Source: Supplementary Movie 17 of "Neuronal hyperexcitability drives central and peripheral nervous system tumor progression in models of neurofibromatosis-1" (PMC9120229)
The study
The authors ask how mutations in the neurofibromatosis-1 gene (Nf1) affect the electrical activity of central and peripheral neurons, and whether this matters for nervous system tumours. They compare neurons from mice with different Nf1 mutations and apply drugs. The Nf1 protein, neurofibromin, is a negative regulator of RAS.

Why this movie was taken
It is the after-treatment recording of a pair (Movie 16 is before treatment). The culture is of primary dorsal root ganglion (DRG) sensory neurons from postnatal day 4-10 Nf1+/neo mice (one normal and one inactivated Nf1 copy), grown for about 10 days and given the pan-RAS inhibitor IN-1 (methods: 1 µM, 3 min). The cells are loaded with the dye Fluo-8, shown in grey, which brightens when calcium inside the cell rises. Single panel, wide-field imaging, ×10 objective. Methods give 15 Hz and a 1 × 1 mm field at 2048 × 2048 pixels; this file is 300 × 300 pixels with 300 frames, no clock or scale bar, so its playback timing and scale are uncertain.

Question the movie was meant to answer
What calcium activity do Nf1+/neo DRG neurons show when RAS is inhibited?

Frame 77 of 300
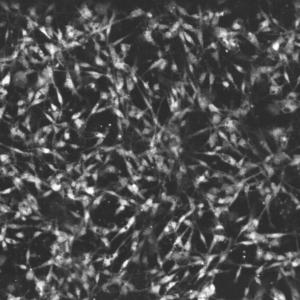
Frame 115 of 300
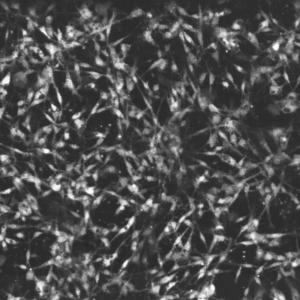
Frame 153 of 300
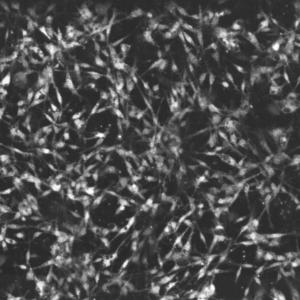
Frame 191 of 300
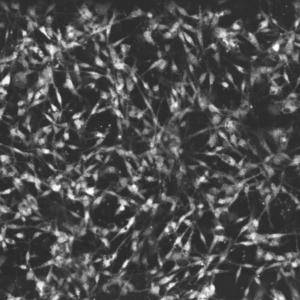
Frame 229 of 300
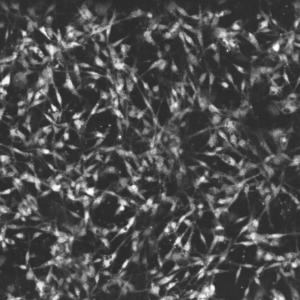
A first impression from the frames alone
Calcium rise starts at the far tip of a process and reaches the body about four frames later, at a speed that fits neither a spike nor an ordinary store-release wave at 15 Hz. Seen: the process, barely visible at rest, brightens from its far tip at about 132-133. The body reaches half its height near 136, both parts stay raised past 153, and the tip fades before the body. Inference: about 60 µm in about four frames is roughly 225 µm/s at the nominal 15 Hz and 1 mm field. Established knowledge: spikes would cross in under one frame, while IP3-driven waves inside cells usually travel at tens of µm/s. So the notes' favoured store-release reading conflicts with the nominal frame rate unless frames were skipped, the tip simply fills faster than the thicker body, or the entry is electrical or spread along the cell with a slower body rise. The start at the tip also suggests a local trigger there, for example contact with an axon or another cell, but none is visible.

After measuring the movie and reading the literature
Ordinary-speed calcium wave; frame clock was misread
In one cell a calcium signal starts in a thin arm and travels into the body, but matching two movies to the paper's printed graphs indicates about 0.6 seconds per frame rather than 1/15 second, so its speed, about 30 micrometres per second, is ordinary.

In one cell the event is real. A thin process, barely visible at rest, brightens at its outer bend at frame 132, and the brightening sweeps into the bright body by frame 136. The 20%-rise time travels as well as the half-rise (r about 0.97; 4.7-5.4 px per frame). That passes the first reader's own refutation test: onset is not simultaneous, so slow filling of the body is not enough. The earliest pixels are a side segment at the bend, and a faint thread beyond it rises later, so the start is in the outer process and not clearly at its end. No measured neighbour changed first. Two touching cells cannot be fully excluded.

The puzzle, too slow for a spike and too fast for store release, depends on taking the Methods' 15 Hz as the movie's rate. The paper's graphs say otherwise. Figs 7G and 5B print 3-minute traces with 30-second bars. A cell in this movie matches Fig. 7G 'Veh', including its broad third peak (r 0.967; null at most 0.772), and a Movie 11 cell matches Fig. 5B Nf1+/neo (r 0.96; null 0.706), each with the whole trace spanning 300 frames. Against this, three of five printed traces found no match, and amplitudes differ (about 20% printed, 42-102% in the movies, probably display scaling). Peak timing does not depend on amplitude, so I still put the clock at about 0.6 s per frame with probability 0.93. The wave then runs at about 26-30 µm/s and lasts about 16 s. Waves in fully active cells are quoted at 15-40 µm/s (PMC4300085).

The best account is an ordinary slow calcium wave inside one cell. Store release is the usual mechanism but is untested here, since there is no blocker, marker or timestamp. 'Schwann-like' is also untested: elongated cells appear in the paper's stained DRG cultures.

Repetition is modest. A screen flagged 6 of 75 sharp events in four of six movies and 0 of 62 in reversed movies. On re-measurement three held: this cell and two in undrugged Movie 13. Two were borderline, including the wild-type one, and Movie 16's failed. Undrugged Movie 13 shows IN-1 is not needed; the data cannot judge genotype or TTX.

Inward spread is known in astrocytes, and transients of about 12 s in DRG satellite glia. The paper does not plot this wave. A by-product for the authors: the printed 'Veh' trace matches a cell in the movie labelled 'after IN-1', so a label may be exchanged. As biology, the anomaly goes away with the corrected clock.

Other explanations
1) True 15 Hz, so about 235-270 µm/s: contradicted by two independent trace matches and the printed time bars; about 5%. 2) Spike or electrical entry with slow filling of the body: predicts simultaneous onset, but the 20% onset itself shifts 3.4 frames (about 2 s); about 3%. 3) Tip fills faster from a simultaneous trigger: same evidence against; about 2%. 4) Two touching cells in sequence: no step in timing at the process-body junction, but not excluded at 3.3 µm/px; about 6%. 5) Travelling outside stimulus or calcium entry rather than stores: neighbours silent, otherwise untested; about 10-15% as mechanism. 6) Artefact: local, no drift, uniform frame differences; below 2%.

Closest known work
Nearest: PMC4300085 (opened), a modelling paper quoting Jaffe's compilation: waves from one pole to the other or from the periphery inward, 15-40 µm/s in fully active cells. Same speed and direction; differs in cell type. PMC11089000 (opened): astrocyte calcium moves from distal processes to soma over seconds, in vivo. PMC10564127 (opened): spontaneous whole-cell and microdomain transients in zebrafish DRG satellite glia, microdomains about 12 s, thapsigargin changes event number; no process-to-body speed in passages read. PMC5451166 (opened): cultured Schwann cells give calcium spikes to neuronal ATP. PMC5968115: listing only. What is left as new: only an example in an unidentified cell of a DRG culture.

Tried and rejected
Broad event detector: mixed slow drift with events, replaced by a fast-rise screen with reversed control. My earlier statement of six events in four movies, including WT, was narrowed after re-measurement: 3 of 6 hold, in two movies. Movie 16 and 17 as one field: correlation 0.089, so no before/after comparison of this cell. Printed traces 7G IN-1 (best 0.744, Movie 13, peaks not aligned), 5B WT (0.683 in its own movie; 0.824 against null 0.823 in Movie 11) and 5B 1809: no convincing match. Five-movie limit reached, so Movies 12 and 15 were not examined.

